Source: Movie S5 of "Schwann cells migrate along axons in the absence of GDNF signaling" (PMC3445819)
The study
The authors place superior cervical ganglia (SCG) from mouse embryos (E15.5 to E18.5) on a three-dimensional rat-tail collagen gel, add nerve growth factor (NGF, 30 ng/ml) to support axon growth, and test whether GDNF has a role in Schwann cell migration along sympathetic axons. They use a kinase inhibitor and ganglia from GDNF knockout embryos.

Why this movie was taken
It is the control explant, to be compared with a GDNF mutant explant filmed in the same way (Movie S6). The exact control genotype and embryonic age are not stated for this movie. It is a single greyscale bright-field view with no fluorescent marker, so cells and axons must be told apart by shape and movement. Imaging started at day in vitro 4, one frame every 30 min; 146 frames, so about 3 days if none are missing. No clock is printed. Scale bar 100 µm.

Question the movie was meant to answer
In a control explant, what do the axons and the Schwann cells do over time?

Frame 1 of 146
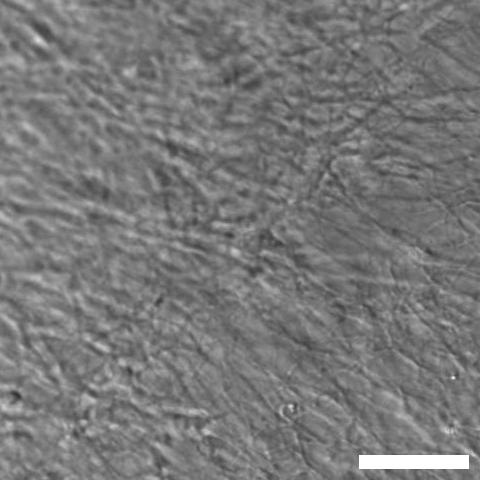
A sympathetic ganglion explant has spent four days in collagen and has already built a dense outgrowth. NGF, acting through TrkA, keeps its neurons alive and drives their axons into the gel. In explants of this same ganglion, axons lead and a wave of S100-positive Schwann cells follows them outward, supported by axonal neuregulin-1 type III and glial ErbB receptors [PMC3241675]. GDNF is a candidate additional cue: cultured Schwann cells express GFRα1 but not Ret, and can respond to GDNF through GFRα1 with NCAM and the kinase Fyn [PMC7529620]. This control sets the normal behaviour of axons and glia against which the GDNF mutant will be judged.

Axons have already crossed the whole field, so the first advance of growth cones is over here. Fine, branching and crossing fibres run mainly from one side toward the opposite lower corner, and some have gathered into thicker bundles. The ganglion probably lies beyond the denser upstream side, where the mat is thick and partly out of focus, so single cells cannot be resolved there. Short, thick, elongated profiles among the fibres could be Schwann cells, but could also be fibroblasts or fascicle segments; a few round bodies may be loose or dying cells. One still frame cannot show migration: bodies that travel along fibres will be the test.

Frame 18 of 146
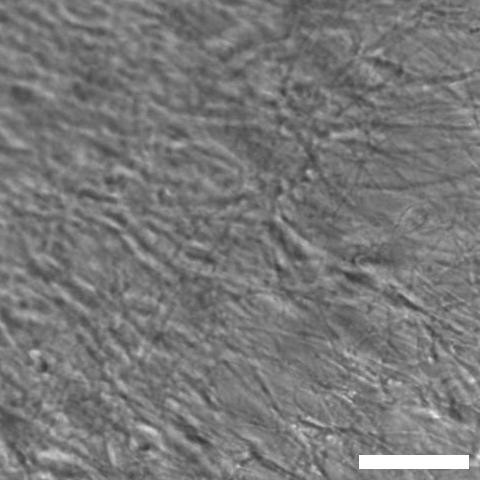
Over about 8.5 hours the outgrowth keeps its overall layout, but its contents turn over, which suggests that cells are moving through an established axon scaffold. The whole mat first shifts together by about 17 µm toward the ganglion, mostly in the first hour, and then stops. So uniform a shift is probably settling of the gel or stage, and should not be read as axon retraction. Thick, elongated profiles appear, shift and vanish within a few hours, too transient for stable fascicles, and by the end several lie nearly end to end along the path running outward from the meeting point of fibres. Their shape and alignment suit Schwann cells; fibroblasts remain possible.

Cells also round up. In the dense mat, a body 20–25 µm across rounds an hour in and stays put for about 2.5 hours, as a dying or loose cell might. At 4.5 hours two spheres, each about 16 µm across, touch along the fibre axis in the outer half and are gone half an hour later. They could be the daughters of a division, although no mother is seen. Near the end, a spindle lying along the fibres shortens and becomes round within an hour, probably by losing adhesion and tightening its actomyosin cortex. No body can be followed outward, so neither speed nor net travel is established.

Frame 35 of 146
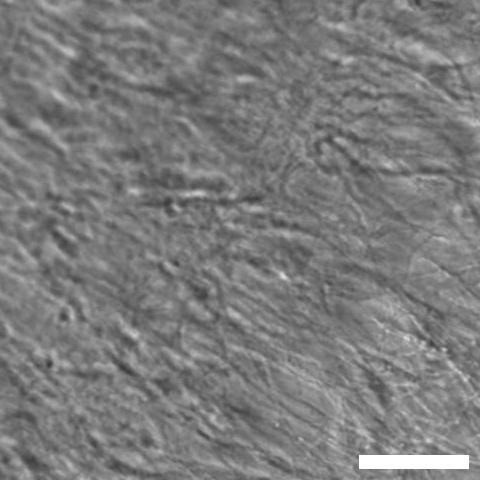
Axons on the outer side are gathering into fewer, thicker bundles, while the bodies among them keep changing places. The many fine fibres that fanned out from the meeting point first form a smooth arc, then a tighter hook that continues into one heavy, wavy strand. In cultured olfactory axons, shafts zip together when adhesion outweighs their tension and unzip when tension rises [PMC5478281]; the same balance probably acts here, perhaps shifted by cells pulling on the axons. A round body in the dense mat moves only about 5 µm, so drift of the whole field cannot explain these changes.

Below the arc, a faint oval outline about 30 µm across lies among the outer fibres for two hours, becomes a bright, granular body with a cleft 2.5 hours in, and has nearly vanished half an hour later. A rounding or dividing cell would do this, but so would a dying one.

The near end-to-end spindles along the outward path give way to mainly thin fibres, while thick profiles turn up beside it, farther out. Inward of the meeting point, short beaded profiles keep recurring along one line, which ends as a long, sharp strand: cells strung along a bundle, or a fascicle tightening or coming into focus. This fits Schwann cells shuttling along axons, but identity and net outward migration remain unproven.

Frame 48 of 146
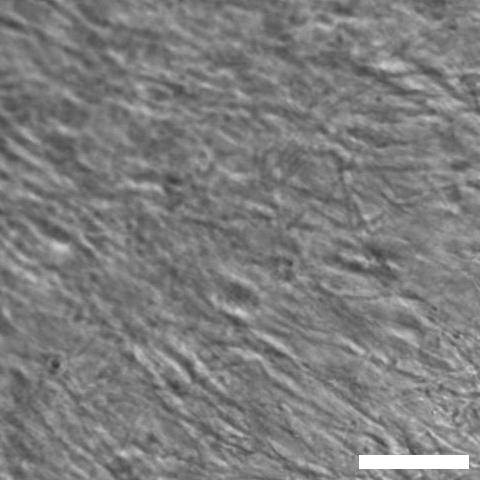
Two rounded cells lie touching in the outer half of the outgrowth 1.5 hours in, the best candidate so far for a division. Each is about 20 µm across and the pair lines up with the fibres; half an hour earlier the site holds irregular granular bodies, and half an hour later the rounded forms are gone. Late division of a Schwann cell, with daughters that flatten again, would fit. No single mother cell is seen, so two neighbours that round together or blebbing, dying cells remain possible. Meanwhile a dark oval body swells on the heavy, wavy strand, keeps its place for about 1.5 hours and is lost.

The outer axon network also loosens and re-sorts, so the earlier bundling was reversible. The hook stays clear for about three hours, then opens, and by the end the heavy strand has given way to straighter fibres crossing at angles, while the sharp inward strand fades. Changing tension, from the axons or from cells pulling on them, probably undoes the adhesion between them.

Thick, spindle-shaped profiles become more prominent in the middle of the outgrowth, and in the last two hours a cluster occupies part of the outer zone that held mainly thin fibres. This suits Schwann cells moving outward on axons, but fibroblasts or cells rising into focus could look the same. The near-stationary round body again argues against drift of the whole field.

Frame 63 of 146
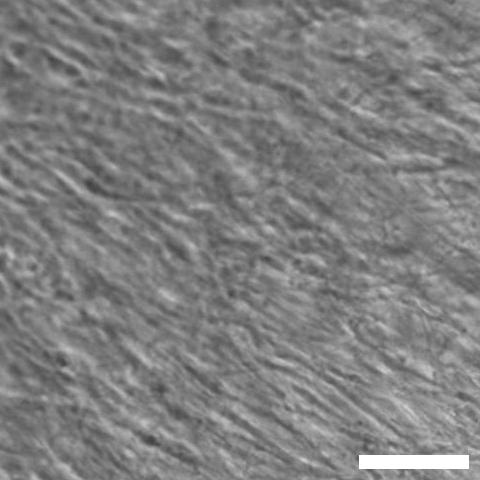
The outgrowth is losing its meeting point of axons and becoming more evenly filled with short, thick profiles aligned with the fibres. A strand re-forms near that point for the first few hours, straightens, then disperses, again suggesting that axon contacts are remade under changing tension. The outer cluster and the broad oval body are soon lost from view, so neither shows a lasting outward advance. A curved, broad profile farther out lasts a few hours and then fades, perhaps a cell passing through the focal plane.

The best cell-like event lies in the dense mat. A strand becomes clear there and holds its position for about four hours; a rounded body appears beside it, and an hour later a tapered profile with a long, thin extension occupies that place. This may be a Schwann cell elongating along a bundle, probably by actin-driven protrusion and adhesion, although a fibroblast or two overlapping structures could look similar. Net migration remains unproven.

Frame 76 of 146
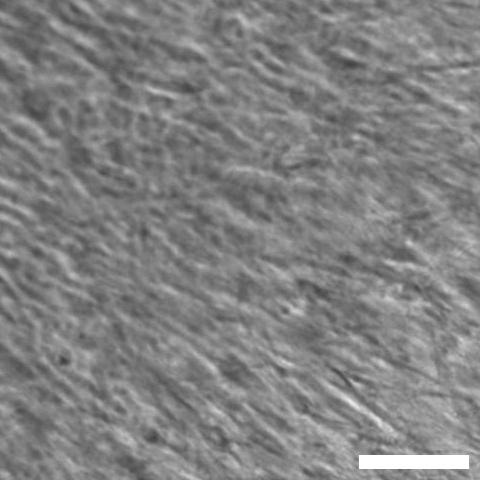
Cells continue to rearrange on the axon scaffold over these 6.5 hours, but the result looks more like local shuffling than an outward wave. In the middle of the outgrowth, short, thick profiles gather into a loose group lined up with the fibres, most clearly about three to four hours in, then break into a different arrangement farther out. This suits Schwann cells exchanging positions along axons, with adhesion and actomyosin traction probably doing the work, but the shift outward cannot be tied to any one cell. A broad, soft-edged body beside them holds its place for a few hours and then becomes indistinct, so it may have flattened or left the focal plane.

In the outer zone, a cell rounds up: a faint oval outline an hour in becomes a sphere about 20 µm across half an hour later, and only a faint outline is left at the next frame. So brief a rounding would suit mitosis, but no daughters are seen and passage through the focal plane fits too. Long parallel fibres nearby become less continuous, while one straight, tapered strand about 75 µm long stands out in the last two hours. It could be an elongated Schwann cell or a newly tightened fascicle. The round body in the dense mat hardly moves relative to its surroundings, as a dead, resting or passively held cell would.

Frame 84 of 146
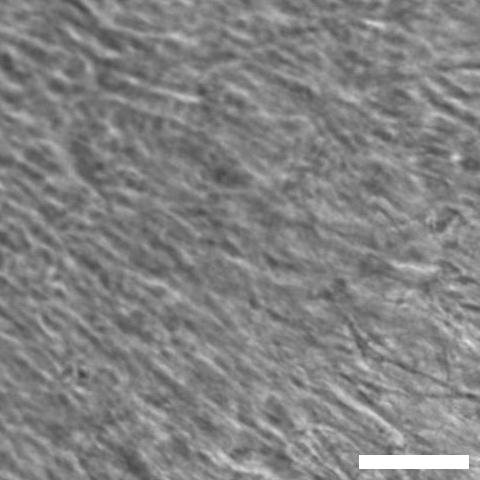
A cell at the outer side of the outgrowth rounds up and stays round for about an hour. A bright, irregular profile occupies the site half an hour into the interval; half an hour later a smooth sphere about 25 µm across stands there and is still there two frames on. It then gives way to a compact body about 15 µm across with a short extension, which becomes a faint, irregular profile at nearly the same place. Losing adhesion and tightening cortical actomyosin would round a cell this way. The duration suits mitosis, and Schwann cells do proliferate on sympathetic axons in these cultures [PMC3241675], but no pair of daughters is resolved; a smaller daughter in focus, shrinkage in a dying cell, or a rounded cell that reattaches would all fit.

Below it, a few fibres appear at a steep angle to the main axis, while the tapered strand keeps almost the same place and so is not a fast-migrating cell. The round body in the dense mat, now clearly two dark granules side by side, shifts about 15–20 µm outward, more than the few micrometres by which the mat as a whole creeps outward; tugging by neighbouring fibres or cells could explain the rest.

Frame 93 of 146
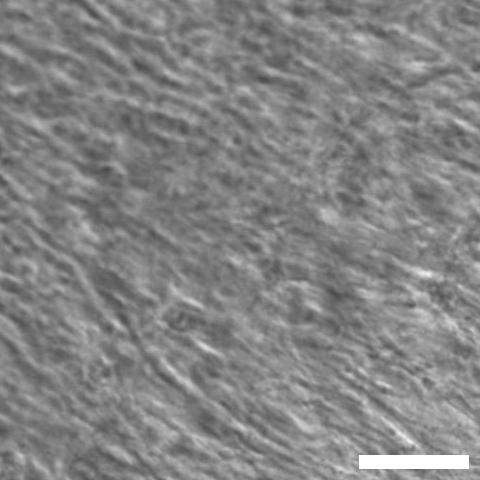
Axons and any cells aligned with them gather into one long bundle in the dense mat, a renewed example of the reversible bundling seen earlier. Separate strands are visible an hour or so before the end; by the last frame they form a gently wavy line at least 200 µm long. Axon adhesion and reduced or redirected tension probably draw them together, though a change of focus could sharpen the line.

In the outer zone, the steep fibres disperse early. The compact body left after the rounding moves outward by about 25 µm in 1.5 hours, near 16 µm per hour and roughly ten times faster than the mat around it, beside a fine branched process. It then holds its place for an hour and is lost by three hours. Each step is smaller than or close to the body's own width, so this is probably one cell, reattached and crawling, and the best short outward track so far; its identity as a Schwann cell is not shown and no daughters are resolved. Elsewhere, granular rounded bodies appear, while a bright profile near the moving body and the tapered strand barely move. One cell's short run does not establish general outward migration; local rearrangement still dominates.

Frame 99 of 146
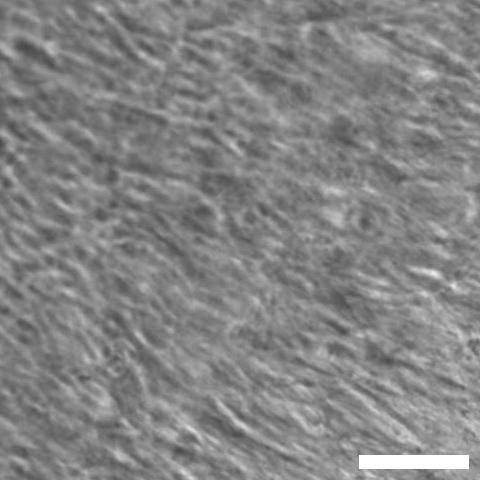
The long bundle in the dense mat comes apart, so this gathering of axons, and of any cells lying along them, was again temporary. The bundle is still sharp half an hour in, is broken within about an hour, and ends as shorter, separate profiles. Rising tension that overcame axon adhesion would do this, although some of the strand may have left the focal plane.

Beside it, a granular mass nearly 30 µm across keeps its place for about 1.5 hours while the bundle disperses, then gives way to two small granular bodies, about 20 µm apart at first and about 30 µm apart by the end. A dying cell breaking into fragments would look like this; a division, or two bodies that had overlapped, cannot be excluded.

In the outer zone, a thin, winding process appears across the fibres midway through, followed by a thicker, granular, elongated profile nearby that is largely gone by the end. A motile Schwann cell or fibroblast that extends and then moves out of focus would fit, but the two are not securely one cell. The bright neighbouring profile stays put, so net outward migration is still not shown.

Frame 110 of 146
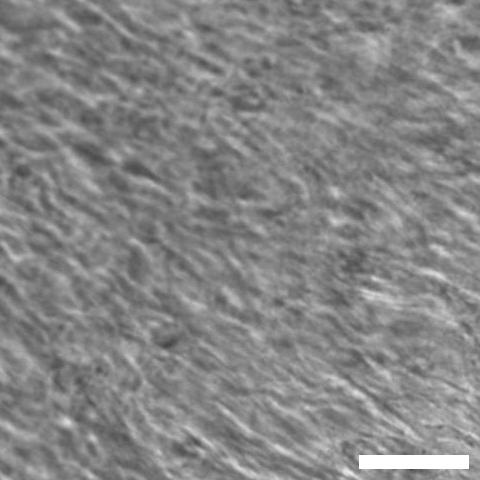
Axons keep their main direction while the profiles among them change again, so the outgrowth is turning over on a stable scaffold, with no front moving outward. The long bundle of the earlier notes does not re-form during these 5.5 hours.

In the outer zone, a granular sphere about 25 µm across stands alone four hours in; no such body is seen there half an hour before or after. A cell that rounds up and flattens again within an hour would do this, as in mitosis, but no daughters appear and a loose cell crossing the focal plane fits equally well. An oval, granular profile in the same zone is sharp an hour in and lost an hour later, perhaps for the same reasons.

Two thick, tapered profiles, each about 40 µm long, lie nearly end to end in the dense mat at the close. Schwann cells in single file along axons would look like this, but they become clear only at the end and their arrival cannot be traced. Other structures hardly move: a small granular body stays within roughly 10–15 µm, as a resting or dying cell might, and the bright outer profile remains in place. Drift therefore cannot explain the turnover, though focus changes may contribute.

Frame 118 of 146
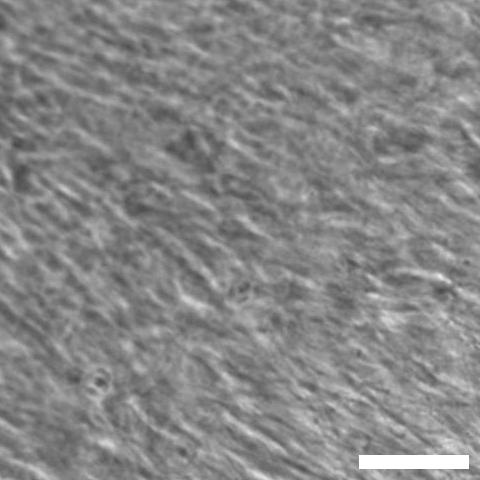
Another cell rounds up in the outer zone, so brief rounding is a recurring behaviour here. A smooth sphere about 25 µm across stands half an hour in where only a vague profile lay; half an hour later a faint outline remains, and then nothing. Loss of adhesion with cortical actomyosin tightening would do this. The shape and brevity would suit a mitotic cell, but no daughters are resolved; transient detachment, or a loose cell drifting through the focal plane, fits equally well.

The two end-to-end tapered profiles in the dense mat soon break up, so they were no lasting chain. In mid-outgrowth, by contrast, a short, tapered profile appears within 1.5 hours and then holds its place for 2.5 hours, as a paused Schwann cell or anchored fascicle might. Granular bodies appear near it early and at the close, too far apart in time to link. The small granular body nearer the ganglion side still barely moves, and net outward migration remains unshown.

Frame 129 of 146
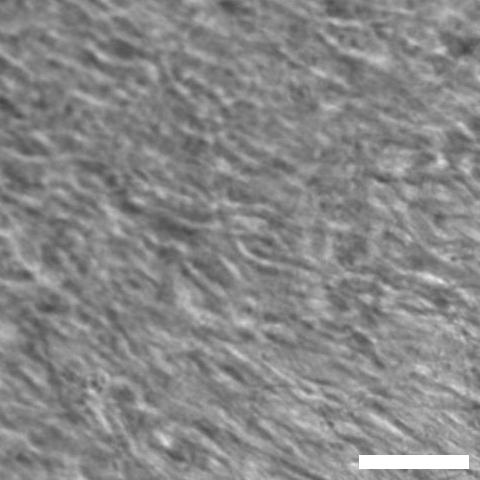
Cells keep shuttling through the axon scaffold, and in the outer zone parallel strands give way to shorter, differently angled profiles. The long parallel strands visible an hour in are replaced by two short, tapered profiles that hold their place for about half an hour before dispersing. Farther inward, a steep, curved profile roughly 40 µm long, clearest in the last hour or two, keeps nearly the same place while it broadens. A Schwann cell or fibroblast spanning between fibres, probably held by adhesions, would fit better than one travelling along them.

An oval body about 30 µm across appears beside the bright outer profile an hour in and is gone an hour later. It may have rounded briefly or crossed the focal plane. The bright profile itself fades, then returns at the same spot, so a focus change could explain part of this turnover.

In mid-outgrowth, the short, tapered profile of the last note becomes diffuse, and a curved strand forms farther out. The small granular body still stays put as thin strands sharpen beside it. Net outward migration remains unshown.

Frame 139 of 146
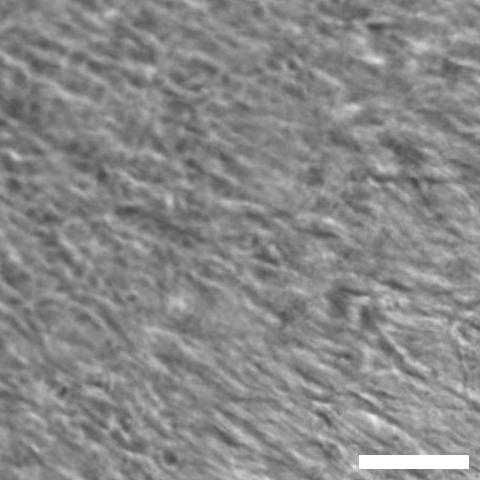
A cell in the outer zone appears to remodel in place and then lie along the axons. At the site of the steep, curved profile, a granular, irregular body is clear an hour in. By mid-interval it is a bent, hooked shape, and it ends joined or closely apposed to a tapered strand roughly 80 µm long that points outward with the fibres. This would fit a Schwann cell extending a process along axons, probably by actin-driven protrusion and adhesion, but a fibroblast or a fascicle crossing the cell remains possible. The hooked part hardly moves, so extension is better supported than migration.

Farther out, a rounded body with a thin process running steeply across the fibres sharpens over the last 1.5 hours, as a cell bridging axons might.

Toward the ganglion side, the small granular body shifts only about 10 µm, then is lost among other profiles. A darker oval beside it holds its place for about 1.5 hours, then looks smaller; compaction or a focus change could explain this. Net outward migration remains unshown.

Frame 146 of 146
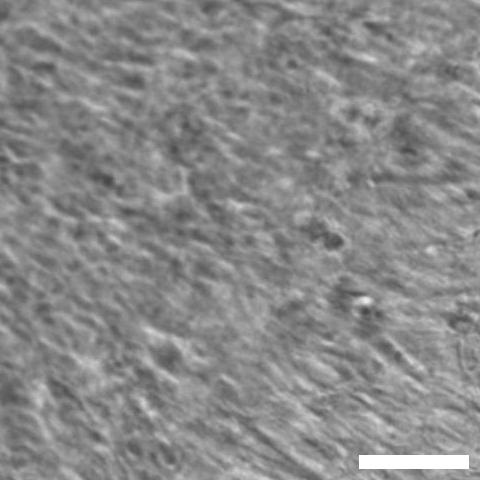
Rounding goes on to the end, with two cells in the outer half of the outgrowth changing shape as a dividing or dying cell would. A vague oval two hours in sharpens over the next hour into a dark body nearly 30 µm long, and half an hour later it has a waist between unequal lobes. Cytokinesis of a Schwann cell would fit, but so would blebbing in a dying cell or two overlapping cells, and the movie ends before they separate.

Nearer the edge, a sphere about 25 µm across stands beside a short, curved profile 1.5 hours in. Half an hour later only a faint ring is left of it, displaced by about 10 µm, while two short dark bodies lie end to end on the adjacent fibre. They are gone at the next frame, and a straight strand then lies along that line. Daughters settling on an axon would look like this, but the faint ring suggests that the sphere was a separate cell leaving focus.

The hooked cell stays put, now with a gap before its tapered strand, so the two may be separate structures. Overall, axons form a persistent but reorganising scaffold with mobile, repeatedly rounding cells, while general net outward migration remains unproven.

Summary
NGF, acting through TrkA, keeps sympathetic neurons alive and supports their axons, along which Schwann cells migrate with help from axonal neuregulin [PMC3241675]. At 0 h axons already span the field, so first outgrowth is not filmed. Over 72.5 h they keep their main direction but re-sort constantly. A fan of outer fibres gathers into a hook and heavy strand by 17 h, which opens by 23.5 h. A bundle at least 200 µm long in the dense mat is complete at 46 h and breaks up by about 47 h. Axon adhesion and changing tension probably drive both.

Spindle-shaped, probably Schwann, cells appear, align and vanish among the fibres. Over the first day the outer zone gains about 20–25% more contrast at spindle width and comes to match the inner mat, which does not change. Fine-fibre contrast in the outer zone falls mainly later, so defocus alone does not explain the gain. Cells round up again and again, at 1–3.5, 4.5, 6.5, 7.5, 11, 18.5, 32.5, 39, 53, 55 and 70.5 h; touching pairs stand at 4.5 and 18.5 h, and one body is two-lobed at 72.5 h.

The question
The movie answers this partly. Axons clearly form a persistent, oriented scaffold whose contacts are remade: compare frames 1, 35 and 48, then 93 and 99. Cell-like bodies turn over on it, and some elongate with the fibres (frames 48, 63, 76), as motile Schwann cells would. The outer zone fills with thick profiles (frames 1 to 48), as arriving or dividing cells would do, though axon thickening could contribute. One body was followed outward, about 25 µm in 1.5 h (frames 84 to 87), too little to give a general speed or direction. The whole mat, including bodies that do not migrate, also creeps outward, mostly at 0.5–1.6 µm per hour from about 9 to 54 h, after moving about 17 µm toward the ganglion in the first two hours; this shared motion is not evidence of migration. Without a marker, fibroblasts cannot be excluded. This control alone cannot show whether GDNF matters.

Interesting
1. Axon bundling is reversible within hours (frames 35 to 48, 93 to 99). In olfactory axons, bundling reflects a balance of adhesion and tension [PMC5478281]; cells pulling on axons could set it here. I am fairly sure of the regrouping and unsure of the cause. Blocking myosin II, or removing glia, while filming labelled axons in z-stacks would test it.

2. Cells round up for an hour or less throughout, and two touching rounded pairs line up with the fibres (frames 10 and 38). In the authors' other control, filmed every 10 min, an axon-aligned spindle rounds, splits in two and flattens within about 40 min, so such a division would fill only one or two frames here. The outgrowth could therefore fill by proliferation as well as migration. My confidence is moderate for the pairs and low for single spheres, which at about 25 µm are nearly twice as wide as that dividing cell by the scale bars; death, detachment or another cell type fits too. A Schwann reporter with a histone label, EdU and a caspase dye would separate these.

3. Some bodies stay nearly still, or only creep with the mat, while neighbouring fibres rearrange (frames 23 to 83, 110 to 129). One granular mass in the dense mat gives way to two small bodies about 30 µm apart (frames 94 to 99). They may be dead, resting or held in collagen. I am fairly sure they do not migrate but not what they are. Viability dye with Sox10 and fibroblast staining afterwards would tell.

